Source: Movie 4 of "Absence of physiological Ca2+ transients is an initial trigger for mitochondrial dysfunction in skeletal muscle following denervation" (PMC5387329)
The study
The authors cut the sciatic nerve in one hind limb of adult mice, with a sham operation on the other limb, and 24 h later isolate single fibers from the flexor digitorum brevis foot muscle. They ask how loss of nerve input and of calcium transients relates to mitochondrial function.

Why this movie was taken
It is a recording made before a brief electric field stimulation, to be compared with one made after it. The caption and original file name say the fiber is denervated; one sentence in the text instead cites this file for sham muscle, so that point is slightly unsure. The transgenic fiber carries mt-cpYFP, a mitochondria-targeted sensor (green); its transient signals, called mitoflashes, are taken to report ROS-related mitochondrial metabolic function, though sensitivity to ROS versus pH is debated. One confocal panel of a live fiber at room temperature, 100 frames, 1 s apart. The excitation channel shown (405 or 488 nm) is not stated. No scale bar.

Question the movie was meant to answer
Before any stimulation, does the mt-cpYFP signal in the fiber change over time, and if so where, how widely and how often?

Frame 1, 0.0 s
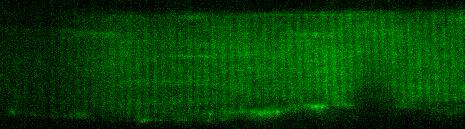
This muscle fiber is resting: isolated 24 h after its nerve was cut (if the caption is right that it is the denervated one), it has no motor neuron to trigger action potentials and calcium release. In an innervated fiber, calcium from the sarcoplasmic reticulum drives contraction and also enters nearby mitochondria, stimulating their dehydrogenases and matching ATP supply to demand. The movie asks what the mitochondria do on their own before field stimulation restores that excitation.

mt-cpYFP sits in the mitochondrial matrix, and its regular cross-bands show mitochondria repeating with the sarcomeres; in mammalian fast muscle they typically lie in pairs beside the Z-lines. Faint streaks along the fiber axis are probably mitochondria in columns between myofibrils, and the brighter patches along one edge fit clusters beneath the sarcolemma. The dark gap at that edge may be a nucleus, which excludes mitochondria, or a dip of the surface out of focus. The preserved banding argues against gross disruption of the lattice.

No compact patch stands out within the interior as a clear mitoflash. The dimmer end probably reflects tilt or taper out of the focal plane rather than lower metabolism, and one frame cannot separate steady brightness from a transient.

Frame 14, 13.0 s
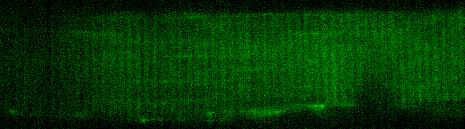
Over these 13 s the fiber's mitochondria stay quiet: no group of them clearly brightens and decays as a mitoflash. In other mouse muscle work, flashes last about 8 s at half height (PMC4589561, PMC2946926), so one of average strength should have outlasted several frames, although a weak one covering only a micrometre or two could be lost in the noise. A quiet spell is unsurprising, since flashes are stochastic and a short window says little about their rate.

The subsarcolemmal patches persist in the same places throughout, which supports reading them as standing mitochondrial clusters, or brightly expressing ones, rather than flashes caught midway. The sarcomeric bands and the dark gap also hold position, so the fiber is not visibly contracting, as expected without nerve or field stimulation.

The mt-cpYFP signal fades broadly, by roughly 15-20%, and fastest in the first few seconds. Photobleaching is the likeliest cause. A small matrix acidification could also dim the sensor, and a single excitation channel cannot separate the two, so this is not evidence of falling metabolism.

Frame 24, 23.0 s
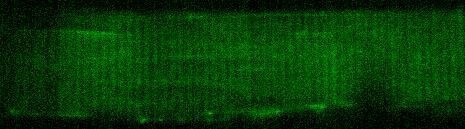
Mitochondria toward the dim end of the fiber now give a steadily rising mt-cpYFP signal, the first clear regional change in this recording. The rise starts at about 20-21 s and climbs over three seconds, to roughly 1.4 times the resting level at 22 s and 1.6 times at 23 s, across most of the fiber's width. The lengthwise streak, probably a column of mitochondria between myofibrils, and the subsarcolemmal clusters at this end brighten by about the same proportion as their surroundings; the streak stands out because it was brighter to begin with.

This could be the start of a broad mitoflash, with many mitochondria raising matrix superoxide or pH together without any imposed stimulus. But the dim end may lie out of focus, and a slight tilt or local movement could bring it into the plane. The dark gap and central bands hold position, so any motion would be local and no gross twitch is visible. Decay within about ten to twenty seconds would favor a flash, lasting brightness a focus change.

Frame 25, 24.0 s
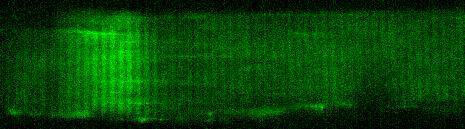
Mitochondria in a stretch of fiber near the dim end now brighten together, and within one second mt-cpYFP jumps from about 1.6 to about three times its resting level. The response spans nearly the full width of the fiber. It looks brightest over roughly ten sarcomeres, where individual mitochondrial bands stand out, but the dimmer fiber beyond them, out to the end of the view, rises by nearly the same proportion. The active region may therefore continue out of sight. It stops abruptly, within a few bands, only on the side facing the fiber's middle, where the mitochondria stay near rest.

This favors a very large mitoflash over the focus change I considered earlier: tilt should grade smoothly along the fiber, whereas this has a sharp edge and the bands and subsarcolemmal clusters keep their places. A local movement is not fully excluded until decay is seen.

Flashes described in resting mouse fibers cover at most about 18 µm² (PMC2946926); this one covers hundreds if each band is a 2 µm sarcomere. Firing of so many mitochondria at once suggests physical connection through the mitochondrial network or a shared local trigger such as calcium. The matrix signal could be superoxide, alkalinization or both.

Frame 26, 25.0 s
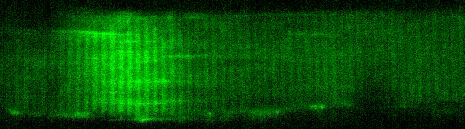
Mitochondria further along the fiber are now joining the response, so it spreads rather than staying in one segment. In one second the sharp front advances about four mitochondrial bands toward the fiber's middle, roughly 8 µm if each band marks a sarcomere of about 2 µm. It still spans most of the width and leads by about a band or more in the fiber's core compared with its edges. The segment behind remains bright, with no decay yet.

I had read the abrupt edge as a boundary; it was a moving front. One lengthwise streak ahead of it looks bright, but it rises by about the same proportion as the mitochondria beside it, so this column probably just holds more sensor and need not carry the signal faster.

The pace suggests a relay or diffusing messenger between neighbours, perhaps ROS-induced ROS release, which is modelled for heart cells under oxidative stress (PMC2813265), or a slow calcium signal; calcium waves in injured rat heart cells run at about 120 µm/s (PMC9842683). Spread itself is unusual, since resting muscle flashes were reported not to propagate simply to neighbours (PMC2946926). The steady outline and bands make a sweeping focus change unlikely.

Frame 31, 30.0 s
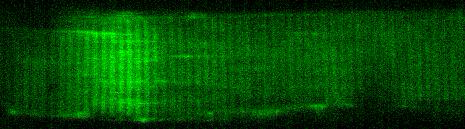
The mitochondria recruited last are already switching off, while those in the original segment stay active. The front advances about three more bands toward the fiber's middle by 26 s, reaching farther mitochondria progressively more weakly. From 27 s it reverses: the farthest recruits fade first, and the edge draws back by roughly one band per second, still moving by 30 s, when it lies about two bands beyond where it stood at 24 s. The advance was therefore a brief excursion, and no fixed position marks its limit.

Time spent active falls steadily with distance, from more than 6 s in the original segment to about 3 s in the farthest recruits. A trigger such as ROS, protons or calcium spreading from the segment and falling below threshold first at the far side would give this pattern. The recruits do not fully recover: they settle at about one and a half times their resting signal.

The fading is too local and fast for photobleaching, and the steady bands argue against a focus shift. The lengthwise streak ahead of the edge fades in step with its surroundings, so it simply holds more sensor.

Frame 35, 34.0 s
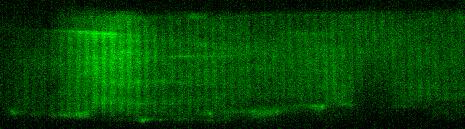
The mitochondria of the active segment are now starting to recover. Through 33 s the core hardly changes while the edge facing the fiber's middle keeps drawing back; by 34 s mt-cpYFP drops across much of the segment, though it is still about three times its resting level. This onset of decay, about ten seconds after the abrupt rise, is what I expected of a large mitoflash, and the steady bands and subsarcolemmal clusters make a focus change less likely.

Recovery is uneven. Mitochondria on the side facing the fiber's middle lose most signal, and those at the very dim end of the view have been declining gradually since 26 s. Between them, a zone near the dim end, where the weak lead-in at 21-23 s appeared, stays brightest longest relative to rest.

Probably the mitochondria in that zone received the stronger or more sustained trigger, and the matrix around them is now clearing superoxide, returning to resting pH, or both. The recruits beyond the edge stay slightly raised, the rest of the fiber stays quiet, and there is no second event.

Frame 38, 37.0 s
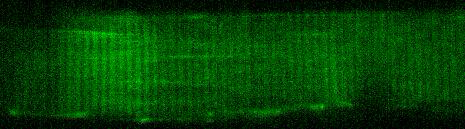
The mitochondria of the active segment keep recovering, and those that held out longest toward the dim end are now losing signal too. mt-cpYFP drops steeply again between 34 and 35 s, then more slowly to 37 s. Recovery is far from complete 13 s after the abrupt onset: the segment looks only modestly brighter than the neighbouring fiber, but it began dimmer, and its signal is still about two and a half times its own resting level. Less than half of the rise has been lost.

The remaining signal is more even across the segment, so the dim-end mitochondria were probably delayed in recovering rather than locked in a lasting state. My suggestion that they received a stronger trigger is therefore only one option; slower clearance of superoxide or slower return of matrix pH would look the same.

A fast rise followed by slower, staggered and partial decay fits a mitoflash shared by many mitochondria that are left in an altered state. The bands and subsarcolemmal clusters hold position, which argues against the focus drifting away, and the rest of the fiber shows no second flash.

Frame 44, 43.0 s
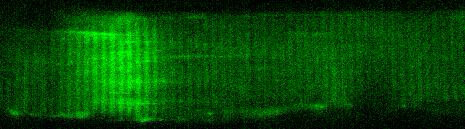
The same segment of mitochondria has fired again. Its mt-cpYFP signal bottoms out at 37-38 s, climbs steadily from 39 s to about three times rest by 42 s, then jumps at 43 s, about 19 s after the first abrupt onset. A ramp of about four seconds followed by a one-second surge repeats the first event, suggesting a local trigger that must build to a threshold before neighbouring mitochondria respond together. The ramp is strongest toward the dim end, as before, and began before the segment had recovered from the first event.

The response again spans nearly the full width and stops sharply toward the fiber's middle, about two bands farther along than at the first surge. Mitochondria just inside that edge, which recovered first last time, now brighten most; probably they had regained more capacity, while those toward the dim end were already near their former peak.

Repetition at one site points to a persistently excitable segment, perhaps with local calcium leak, ROS stress or mild isolation damage, rather than random flashes. Steady bands and a quiet remainder of the fiber argue against contraction or refocusing. Superoxide and alkalinization remain indistinguishable.

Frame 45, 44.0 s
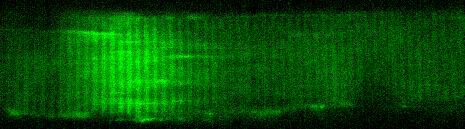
The second event is now spreading, as the first did one second after its surge: mitochondria past the sharp edge are joining in toward the fiber's middle. About three more bands brighten clearly and several beyond them weakly, while the original segment stays active.

The edge is therefore not a barrier: it marks where the response has reached at that moment, and it moves again. The lengthwise columns ahead of the front, including the streak seen in the first event, look conspicuous, but they rise at nearly the same time and by nearly the same proportion as the mitochondria beside them. They may join marginally early, but mostly they just hold more sensor, so there is little sign that they relay the signal lengthwise.

The bands keep their position and spacing as they brighten, so new mitochondria are responding rather than bright ones moving. It also argues against a calcium release large enough to shorten sarcomeres, unless contraction was blocked. A small calcium leak, or a relay of ROS or pH between mitochondria, remains possible.

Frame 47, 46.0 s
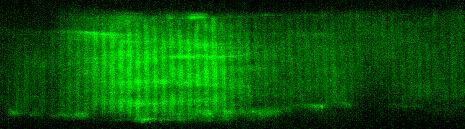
The second event has become a stronger spreading wave: neighbouring mitochondria, only weakly active at 44 s, now nearly match the original segment, at about three times their resting signal. The front gains about four bands toward the fiber's middle by 45 s, then two to three more by 46 s, with a weakening fringe of about eight bands ahead. That is roughly 8 µm/s at its fastest if each band is a 2 µm sarcomere, much like the first wave, then a slowing.

The original segment stays active. The dim-end side was already involved out to the end of the view, so only one direction of spread can be followed. Subsarcolemmal clusters beside the new zone also brighten, so surface mitochondria join in.

A relay, each group triggering the next through ROS, pH or calcium, could carry the signal this far with little loss. But the slowing front and the graded fringe also fit a messenger diffusing from the segment and driving mitochondria near it to their maximum; the movie does not decide between them. Band spacing holds, so no contraction accompanies it.

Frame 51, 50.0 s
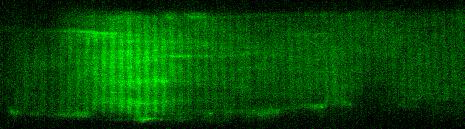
The mitochondria recruited by the wave are now recovering in reverse order, the farthest first, while the original segment stays active. The wave is at its farthest at 46-47 s. The outer bands weaken by 48 s, and the loss then moves back toward the origin through 50 s, leaving an edge about four bands nearer the fiber's middle than the original surge reached. Near recruits held a strong signal for 5 s or more and the farthest for only about 3 s, so the zones differ more in duration than in peak response.

If each group fired for the same fixed time, the origin would have recovered first. Recruited mitochondria probably either depend on a continuing trigger from the origin, such as ROS or a small calcium leak, or clear superoxide or restore pH faster. An advance that slows, stops and retreats from the far side fits a messenger spreading from the origin better than the purely self-sustaining relay I considered at 46 s.

Subsarcolemmal clusters beside the recruits fade too, and the lengthwise column fades in proportion to its surroundings. The bands hold position, arguing against focus loss.

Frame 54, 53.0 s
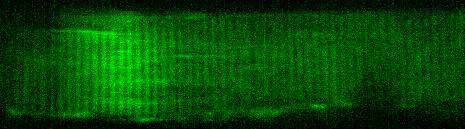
The mitochondria of the original segment remain active 10 s after the second surge, while the edge keeps retreating into them. At 51 s the outermost one or two bands still lit on the side facing the fiber's middle lose much of their mt-cpYFP signal, and the loss then slows, so by 53 s the boundary is softer and slightly closer to the dim end. The lengthwise column beyond it also fades but stays visible; since it remains brighter than its surroundings after they recover, it may partly just hold more sensor.

Mitochondria toward the dim end show no comparable loss, repeating the first event's order of recovery. At the same delay, though, that event was already fading clearly; the core now holds on longer, perhaps because its trigger (ROS or a local calcium leak) lasts longer or superoxide clearance or pH recovery is slower. These explanations cannot be separated here. The band spacing and subsarcolemmal clusters hold steady, and no second site fires.

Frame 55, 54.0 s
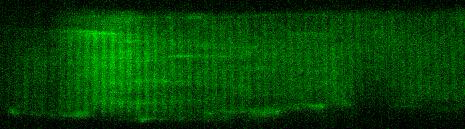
The mitochondria of the original segment now recover together: after holding nearly steady at 53 s, their mt-cpYFP signal drops sharply within one second, across most of the fiber's width. The loss is greatest on the side facing the fiber's middle, while the dim-end side and its lengthwise column keep more signal, so the order of recovery matches the first event.

The timing is close too. The first event's steep fall ran from 33 to 35 s, 9-11 s after its surge, and this one begins 10-11 s after the surge at 43 s. My suggestion at 53 s that the core was holding on longer therefore amounts to only about a second. A similar duration points to an intrinsic limit, such as depletion of the driving state or a set time for superoxide clearance or pH recovery, though two events are few.

The bands keep their positions and the subsarcolemmal clusters elsewhere stay steady, so neither contraction nor defocus explains the fall.

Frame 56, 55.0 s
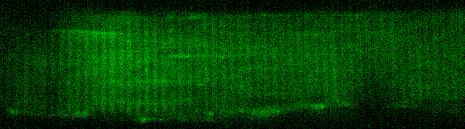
The mitochondria of the original segment keep recovering for a second consecutive second, 12 s after the surge. Their mt-cpYFP signal falls again, even more steeply than at 54 s, across most of the fiber's width, and the bands that had stayed brightest now look only modestly brighter than the neighbouring fiber. That match is partly apparent: this segment was dimmer at rest, so it is still about 2.4 times its resting level, while the recruits are at about 1.6 times. The two zones have not yet reached the same state.

The steep loss spans about two seconds, as it did in the first event, so the shutdown is probably staggered among mitochondria rather than a single synchronized switch. The lengthwise column falls in proportion to its surroundings and stays visible because it holds more sensor.

Bands keep their positions and the fiber far from the segment is steady, so superoxide clearance, pH recovery or both explain the fall better than defocus. The first event stalled at this same raised level before refiring; a third surge near 62 s would suggest a rhythm, but that is a guess.

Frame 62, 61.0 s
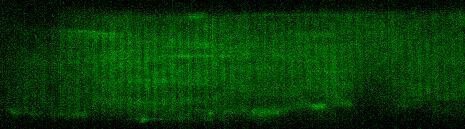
The mitochondria of the active segment keep recovering without refiring by 61 s, but they do not return to rest. Most of the further loss of mt-cpYFP signal occurs by 57-58 s; the decline is then slow. The segment now blends with the neighbouring fiber only because it was dimmer at rest: after allowing for bleaching it is still nearly twice its resting level, and the recruited zone about one and a half times. Superoxide clearance or pH recovery is therefore incomplete, as after the first event, though it has gone further this time.

Meanwhile the recruited mitochondria beyond the segment brighten again, weakly and briefly: their signal rises by about a tenth at 57-58 s, over some 15-20 bands toward the fiber's middle at once, then ebbs. The segment is falling at that moment and the far end of the fiber does not change, so neither refocusing nor brighter illumination explains it easily. It may be a faint aftershock of the same trigger.

Both lengthwise columns change in proportion to their surroundings, which supports their simply holding more sensor. The rhythm I guessed at is still untested, since a 19 s interval would put the next surge near 62 s.

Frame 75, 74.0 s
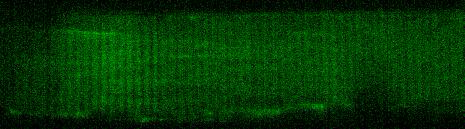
The mitochondria of the twice-active segment stay quiet past 62 s, so the 19 s rhythm I guessed at fails; they then begin a weaker third rise. Their mt-cpYFP signal, still raised above rest, stops falling at about 65-67 s, climbs from 68 s, and peaks briefly at 71 s. By 73 s about half of the gain is lost, and it then holds a low plateau. The rise again starts toward the dim end and is greatest there, at about three times the resting level at the peak, but the mitochondria nearer the fiber's middle barely join and no front spreads to the former recruits.

Return to the same site supports a locally excitable segment, but with irregular timing, as if a trigger such as ROS or a small calcium leak must rebuild to a threshold. Here the ramp and a small one-second step resemble the earlier lead-ins, yet they fail to set off the full surge, perhaps because the trigger was weaker or the middle-facing mitochondria were less responsive.

The former recruits and the upper-edge cluster beside them fade slowly as they finish recovering. The bands and lower subsarcolemmal clusters hold position, so a focus shift is not needed to explain the change.

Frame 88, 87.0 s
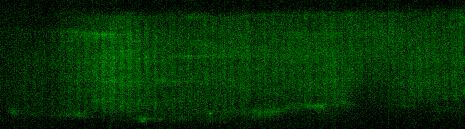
The mitochondria of the excitable segment stay weakly active without firing: after the brief peak at 71 s, the third rise neither surges nor spreads, so it looks like a partial response rather than the lead-in to a full event. Their mt-cpYFP signal holds a low plateau with a small bump near 82 s, then slips by 85-87 s, mainly on the dim-end side, while the bands nearer the fiber's middle lose less. The segment looks only modestly brighter than its neighbours but remains about twice its own resting level after allowing for bleaching. Earlier lead-ins surged within a few seconds; this plateau lasts more than ten, so probably the trigger (ROS or a small calcium leak) stayed below threshold, or too few mitochondria had recovered enough to respond together.

The fading order, dim end first, reverses that of both full events, as expected if this time the rise was strongest there; the change is small, and bleaching or slight defocus could contribute. The former recruits drift down to near their resting level. No other site fires.

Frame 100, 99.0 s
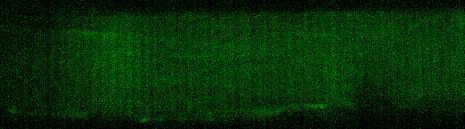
The mitochondria of the excitable segment settle further, so the third rise ends without another surge or a spreading front. Their mt-cpYFP signal weakens mostly by 91-93 s, then changes little beyond flicker through 99 s, and the dim-end lengthwise column fades with them. The segment still does not reach its starting state: it remains brighter than before the first event even though the rest of the fiber has lost about a quarter of its signal since then, probably to bleaching. Bands soften along the whole fiber in the last 10-15 s, so slight defocus may contribute to the late fading, though the clusters stay in place.

Over 99 s, then, this unstimulated fiber produced two large events, at 24 and 43 s, a faint rise in the recruited zone at 57-58 s and a partial third response peaking at 71 s, all in or beside one segment. The mitochondria can therefore activate without imposed excitation, probably through local ROS, pH or calcium leak, and they keep a raised matrix signal between events. One fiber cannot show whether denervation or isolation caused this, and the single channel cannot separate superoxide from alkalinization.

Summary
In this resting muscle fiber, mitochondria repeat with the sarcomeres, and matrix mt-cpYFP reports their flashes (superoxide, alkalinization or both). Apart from broad fading, probably bleaching (over a third by the end), they stayed quiet until about 20 s. After a ramp of three to four seconds, mitochondria across nearly the full width of a stretch near the dim end surged together at 24 s, to over three times their resting signal. Recruitment spread about seven bands toward the fiber's middle by 26 s, then retreated, farthest first; the core fell steeply at 33-35 s but stayed about 2.4 times above rest.

From there the signal climbed again from 39 s and the same stretch fired at 43 s. This wave travelled farther, at up to about 8 µm/s if bands are 2 µm sarcomeres, slowed, and stopped by 46-47 s. The farthest recruits again recovered first; the core fell at 54-55 s. Beyond it, a faint rise passed at 57-58 s. A weak third response (about 67-93 s, peaking at 71 s) did not spread. Allowing for bleaching, the segment never returned to its starting level. Band positions held throughout, so no contraction was visible. A local trigger plus limited spread between mitochondria, through ROS, pH or calcium, probably explains this pattern.

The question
Yes: before stimulation the mt-cpYFP signal changes, in one region near the dim end. Its brightest part covers roughly ten sarcomeres lengthwise and nearly the full width; dimmer fiber out to the end of the view rises in proportion, so the full length is unknown. It spreads temporarily toward the fiber's middle. Two large events occurred in about 100 s, with surges at 24 and 43 s, plus a partial third response and one faint rise. The frames at 30 and 44 s show the active region against a quiet remainder; 0 s shows rest, and 55 and 99 s incomplete recovery.

The movie answers where and how often clearly for this fiber and focal plane. It does not show whether denervation is responsible: the fiber's label is slightly unsure, and superoxide and pH remain unseparated. In the paper's separate sham recording, a smaller group of mitochondria across part of the width also lights up abruptly and stays lit, without a spreading wave, so regional firing alone does not identify denervation.

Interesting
1. Both waves slowed and then retreated, and activity lasted longest near the origin and shortest in the farthest recruits. Recruits may depend on a messenger spreading from the core, or clear the signal faster. The order is clear in both events; the cause is a guess. Test: image calcium and matrix pH alongside mt-cpYFP, and add a mitochondrial ROS scavenger.

2. One segment fired repeatedly, each time after a ramp of a few seconds, and both full events fell steeply about 9-12 s after the surge. This could mean a local calcium leak, former endplate or isolation damage, with an intrinsic limit on duration. Flashes elsewhere are often linked to brief opening of the permeability transition pore (PMC7642813), though blocking it did not change them in another study of mouse muscle fibers (PMC2946926). Repetition is certain; the duration rests on two events. Test: record longer, label endplates with bungarotoxin, and block ryanodine receptors or the pore.

3. The segment stayed raised between events; the second wave went farther than the first, while the third response failed. Incomplete recovery may have primed neighbours once, yet similar residual activation did not later produce a full event. This is tentative, since bleaching and late defocus affect the baseline. Test: trigger paired flashes by local laser at varied intervals, using both excitation channels.

